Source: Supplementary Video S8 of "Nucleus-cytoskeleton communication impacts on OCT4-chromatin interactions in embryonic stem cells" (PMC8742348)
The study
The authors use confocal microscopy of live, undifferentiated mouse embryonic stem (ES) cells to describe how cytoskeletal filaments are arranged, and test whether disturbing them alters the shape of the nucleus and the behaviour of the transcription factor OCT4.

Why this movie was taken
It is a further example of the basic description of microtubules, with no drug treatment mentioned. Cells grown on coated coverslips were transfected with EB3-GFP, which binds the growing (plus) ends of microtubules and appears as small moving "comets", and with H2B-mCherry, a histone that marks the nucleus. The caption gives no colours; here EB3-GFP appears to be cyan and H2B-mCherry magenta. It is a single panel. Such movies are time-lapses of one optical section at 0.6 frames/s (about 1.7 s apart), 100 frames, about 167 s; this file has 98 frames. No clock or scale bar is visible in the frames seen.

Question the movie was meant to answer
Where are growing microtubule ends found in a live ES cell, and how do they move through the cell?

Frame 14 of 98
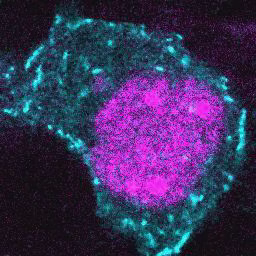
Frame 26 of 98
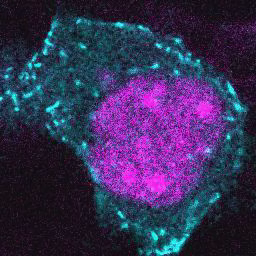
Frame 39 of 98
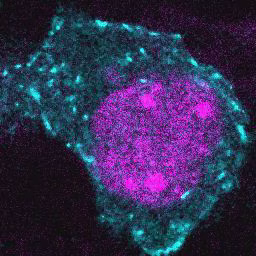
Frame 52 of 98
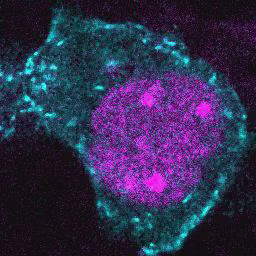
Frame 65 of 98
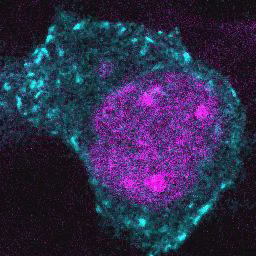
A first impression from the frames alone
The notch and the far-side indentation may be two ends of one nuclear furrow that carries microtubules. Seen: EB3 spots first appear well inside the nuclear outline and move outward at the far-side indentation (frames 14-20, 26-31, again about 59-61 and 75-86). At the notch, EB3 also appears just inside the outline (about frames 42-45, again 78-81), and in frame 45 a faint streak points inward. The two sites lie almost opposite each other. Inference: one groove or tunnel could cross the nucleus and guide growing ends from one cytoplasmic side to the other. At the comet speeds in the notes, an end entering near frame 45 could emerge near frames 75-85, when streaks are seen, but no single comet was followed across. Two unrelated local dents, or growth above or below the nucleus, are simpler alternatives.

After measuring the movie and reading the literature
No sign of a tunnel through the nucleus
In one stem cell, growing microtubule tips do enter or leave two dents on opposite sides of the nucleus, but they also visit a third dent, and none (0 of 9 tracks) was seen crossing between the two, so one shared groove is not supported; a groove above or below the imaged plane could not be tested.

The test that would settle the proposal, a z-stack with a nuclear envelope marker, cannot be run on this single optical section of one cell. What can be tested here went against a furrow in the imaged plane.

The first reader saw two dents on opposite sides of a mouse ES cell nucleus, with microtubule tips entering one and leaving the other. Both dents persist in 7 of 7 time windows, but so does a third cleft on top. EB3 tips visit 3 of 3, and the top holds most interior spots: 40, against 8 at the notch and 9 at the far side. The pair is not special.

At the far side, 4 of 6 linked comets clearly travel outward, at 0.13-0.17 um/s. At the notch, 2 of 2 linked comets drift mostly along the nuclear edge rather than towards the far side. A faint second signal beside the first reaches about 2 um inside; that is the streak the reader noticed.

Nothing crosses: 0 of 9 tracks or signals at the two dents. Only two detections in the whole movie lie deeper than 30 pixels inside the nucleus, both isolated. A search for constant-speed tracks along the line stayed within the range of random chords, although all synthetic comets at a signal-to-noise of 5 or more were recovered; most at 4 would be missed. Chromatin is not depleted along the line.

Some measurements lean the other way. Mean EB3 along the line is at about the 90th percentile of chords. At measured far-side speeds, the entry at frames 41-47 predicts exits near frames 70-84, and two of seven far-side events (frames 75, 82) fall there. With events this frequent, that is weak evidence.

The simplest account is separate dents and microtubules draped over a curved nucleus, moving into or out of focus. The out-of-plane path and the cause of the dents are untested. In one other cell of the paper, microtubules lie in a groove between nuclear lobes, so a groove above or below the plane remains possible.

The paper already reports comets poking the nucleus in 24% of 25 cells, illustrates this with what appears to be this same cell, and plots the far-side outward flow. It finds no significant sphericity change with taxol or vinblastine. Microtubule-associated nuclear folds are known in other cells. What stands is largely in the source paper; what would be new is not supported.

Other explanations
1. A through-going furrow or tunnel in this plane carrying microtubules: about 2%. For: opposed dents; outward motion at one. Against: 0 of 9 tracks or signals cross though SNR 5 or more would be found; no H2B gap; 2 of 2 notch tracks run along the outline.
2. A surface groove out of plane whose ends are these dents: about 10%. For: such a groove exists in 1 other ES cell of the paper; f75 and f82 fit the delay. Against or neutral: no direct evidence here; 3 of 7 far-side events (f14, 22, 24) come before both linked notch entries and would need entries before frame 1, so they are uninformative; f58 fits only two weak single-frame spots; f86 falls just outside the window. Two hits among seven frequent events are weak evidence. Not testable here.
3. Bleed-through, bleaching or noise making the main tracks: about 1%; excluded by SNR, linked motion and the negative-peak control. Noise remains possible for the 5-6 SD single spots.
4. Microtubule pushing as the cause of the dents: untested in this movie, about 7%. Dents persist in windows between comets; the paper found no significant sphericity change with taxol or vinblastine, which does not measure local dents.

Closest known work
Nearest: PMC8742348 (source, opened in passages), apparently the same cell: comets poking the nucleus and far-side outward flow. Left as new: only the link between the two dents, which is not supported.
PMC12174318 (passages opened): nuclear envelope invaginations linked to microtubule-dependent DNA-break mobility in BRCA1-deficient MEFs, with lamin B1; differs in cell type and context; no EB3 comets in the passages read.
PMC516025 (passages opened): HL-60 nuclear lobulation needs intact microtubules; its model places invaginations near the centrosome; fixed cells of another type.
PMC10076026 (abstract only): microtubules negatively regulate actomyosin-induced nuclear invaginations.
The source's discussion cites microtubule-generated invaginations in myeloid progenitors (ref 76); a search did not find that paper.

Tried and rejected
Could not be run: z-stack, envelope marker, microtubule depolymerisation. Run: kymographs along notch-far, top-bottom and control chords; constant-speed track search with null chords and synthetic comets; H2B and EB3 chord profiles against 180 chords; depth histogram and negative-peak control; repeat-frame check; comet linking. None showed a crossing; mean EB3 on the line was high (about 90th percentile). Limits: outlines are 14-frame averages of a bleaching channel (depth error perhaps 2-3 px, an estimate); the search assumes a nearly straight path, covered for curved paths only by the deep-spot count; comets of SNR 4 or less would mostly be missed; compressed video.

